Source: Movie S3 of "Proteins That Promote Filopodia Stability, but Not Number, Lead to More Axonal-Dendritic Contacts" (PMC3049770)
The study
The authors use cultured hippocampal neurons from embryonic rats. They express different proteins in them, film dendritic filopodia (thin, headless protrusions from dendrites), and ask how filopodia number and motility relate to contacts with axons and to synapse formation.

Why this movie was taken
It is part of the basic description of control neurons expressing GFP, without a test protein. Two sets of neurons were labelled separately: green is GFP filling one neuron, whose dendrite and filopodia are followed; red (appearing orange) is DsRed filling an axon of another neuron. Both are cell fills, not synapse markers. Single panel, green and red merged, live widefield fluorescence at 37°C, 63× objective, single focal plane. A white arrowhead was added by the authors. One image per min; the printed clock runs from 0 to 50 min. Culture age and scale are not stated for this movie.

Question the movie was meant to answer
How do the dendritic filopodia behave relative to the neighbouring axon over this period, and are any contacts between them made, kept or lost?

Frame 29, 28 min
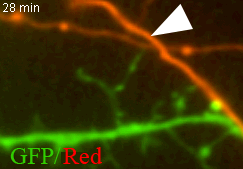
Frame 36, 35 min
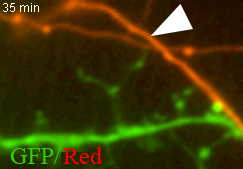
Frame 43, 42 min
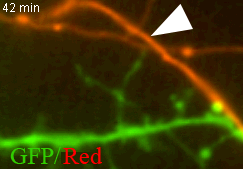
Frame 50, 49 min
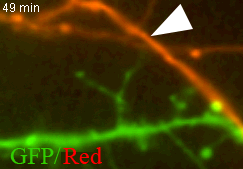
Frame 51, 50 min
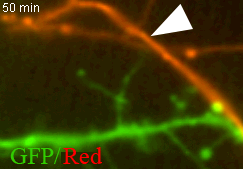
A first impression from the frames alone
The fork's node slides toward the dendrite while both branch tips stay almost in place. Frames: from about 38 min the node moves toward the shaft, the stalk shortens and both branches lengthen. The fork looks narrower at 50 min than at 35 min, and neither tip is visibly dragged along. Inference: a simple pull from the stalk should drag an unanchored tip. If the stalk is two adhering filopodia, unzipping under higher tension or weaker mutual adhesion would shorten it and narrow the fork. Lengthening both branches at the stalk's expense fits this. Zippering of thin processes is known for axons; a dendritic filopodium whose fork is a mobile zipper would be unusual. An actin-driven shift of a true branch point is the alternative.

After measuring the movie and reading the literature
A forked filopodium's branch point wanders back and forth
In one forked protrusion on one nerve cell's dendrite, the branch point moved about half a micrometre toward the dendrite late in the film, bringing the fork back close to its earlier shape, and only one of its two branches measurably lengthened; why it moved is untested.

What cannot be tested comes first: this is one fork in one movie, filmed in one focal plane with a cell fill, so the cause of its movement is unknown. None of the five other movies opened has a comparable long-lived fork.

A long forked filopodium rises from the green dendrite; its right branch ends at a red axon. The first reader saw the node slide toward the dendrite from about 38 min and suggested two adhering filopodia unzipping.

The node does move. Two independent finders place it 5-6 px nearer the dendrite at 45-50 min than at 35-38 min, against noise of about 1.5 px, and the stalk falls from 42 to 35 px after referencing to the dendrite flanks. The fork narrows by 13-22 degrees. The shift is roughly half a micrometre, about one line width, and includes 5 px to the right.

Two parts of the description fail. At 14-19 min the stalk (38 px), node position and angle were already close to their final values, so the wide fork of 20-38 min is an excursion from which the node roughly returns. And only one of two branches gains: the left by about 4.5 px, the right by 0.6 px, within error; the right was measured to a fixed row short of the axon.

Unzipping of two fixed-length strands would conserve each path from base to tip. The right path drops by about 6 px, the left by only 2-3 px. The left branch's gain does fit a zipper, and strands that also change length cannot be excluded. Stalk brightness is inconclusive. The zipper is not supported, but not ruled out.

Seen at the node: a bright swelling beside it is at the node by 32-35 min, the node becomes a triangular patch, and a thin third branch grows from its lower right side at 40-46 min, then shortens. I infer that a true branch point is being remodelled (about 50%). Against this, much of the shift precedes or only coincides with the third branch, the node is never at the equal-tension point, and a pull on the dendrite is not shown because its flanks move too. Tilt remains possible: the node was out of focus before 14 min while the tips were sharp, and the stalk brightens later.

The paper uses the movie as an example of a stable contact and shows this fork in Fig 3A without comment; Fig S2 could not be viewed. The nearest paper opened, PMC5478281, describes mobile Y vertices between axons. What is left as new is a single small example in a dendritic filopodium, with its mechanism untested.

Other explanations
1. Mobile zipper of two adhering filopodia (about 12%). FOR: stalk shortens, fork narrows, left branch gains (slope -0.73); stalk integrated green about 1.12 times the mean branch, between one and two strands but confounded by beads, dendrite glow and display scaling. AGAINST: two fixed-length strands should keep both base-to-tip paths. At 35-50 min stalk+right falls 90.8 to 84.3 px and stalk+left 87.4 to 84.6 (local stalk); using the flank-referenced stalk from the same table, 89.2 to 82.9 and 85.7 to 83.3. So the right path fails clearly, the left path only weakly. Caveat: the right path ends at a fixed image row, so the earlier rise of stalk+right (79 to 91 px over 14-38 min) is partly dendrite drift of about 5 px. Strands that also change length escape the test.

2. Tilt of the fork in depth (about 15% as main cause). FOR: single focal plane; node out of the tips' plane before 14 min; stalk integrated green rises 138 to 245 at 35-50 min, with large scatter, as refocusing or foreshortening could give. AGAINST: stalk FWHM 7-9 px without trend, no focus jump, sideways movement. Not excluded.

3. Apparent shift from the growing bulge and third branch (about 13% as main cause). FOR: similar timing and direction. AGAINST: the left arm meets the node lower in the raw crops too; two methods agree. Probably adds a few pixels.

4. Stage drift: rejected by dendrite-flank referencing. Remaining 10%: none of these.

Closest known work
PMC5478281 (nearest; passages opened): axon shaft zippering in olfactory explants; Y vertices move at about 1 µm/min, set by tension against adhesion, reversible under manipulation, equilibrium angles mostly 34-60 degrees. Same: mobile Y vertex of thin neuronal processes. Differs: separate axons shown by SEM; here one GFP-filled dendrite, fork angle 80-120 degrees, no evidence of two strands. Left as new: only one example of a dendritic filopodium's branch point moving about 0.5 µm and roughly back.
PMC11900186 (passages opened): retraction fibres and pulled membrane tubes bulge preferentially at three-way junctions under tension. Same: bulge at a junction of thin tubes. Differs: not neurons; bulging, not displacement.
PMC9998662 (not opened, abstract only): actin control of dendritic filopodia; background.
PMC3049770 (source, passages and figures opened): shows the fork, no comment found on its node.

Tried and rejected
Red-channel registration: discarded, window contained the fixed white arrowhead, giving false zero drift. Whole-field green shift: not used, biased by the fixed label and moving structures. Stalk/branch intensity as a one-versus-two strand test: inconclusive. Equal-tension point: node not there at any time. Local dendrite pull: not supported, flanks move too. Minutes 0-13 excluded, node out of focus. Fork angle differs by about 20 degrees between methods, so only its change is used. Literature: limited open-access title/abstract search; several queries returned little of relevance, so absence in print is not established.

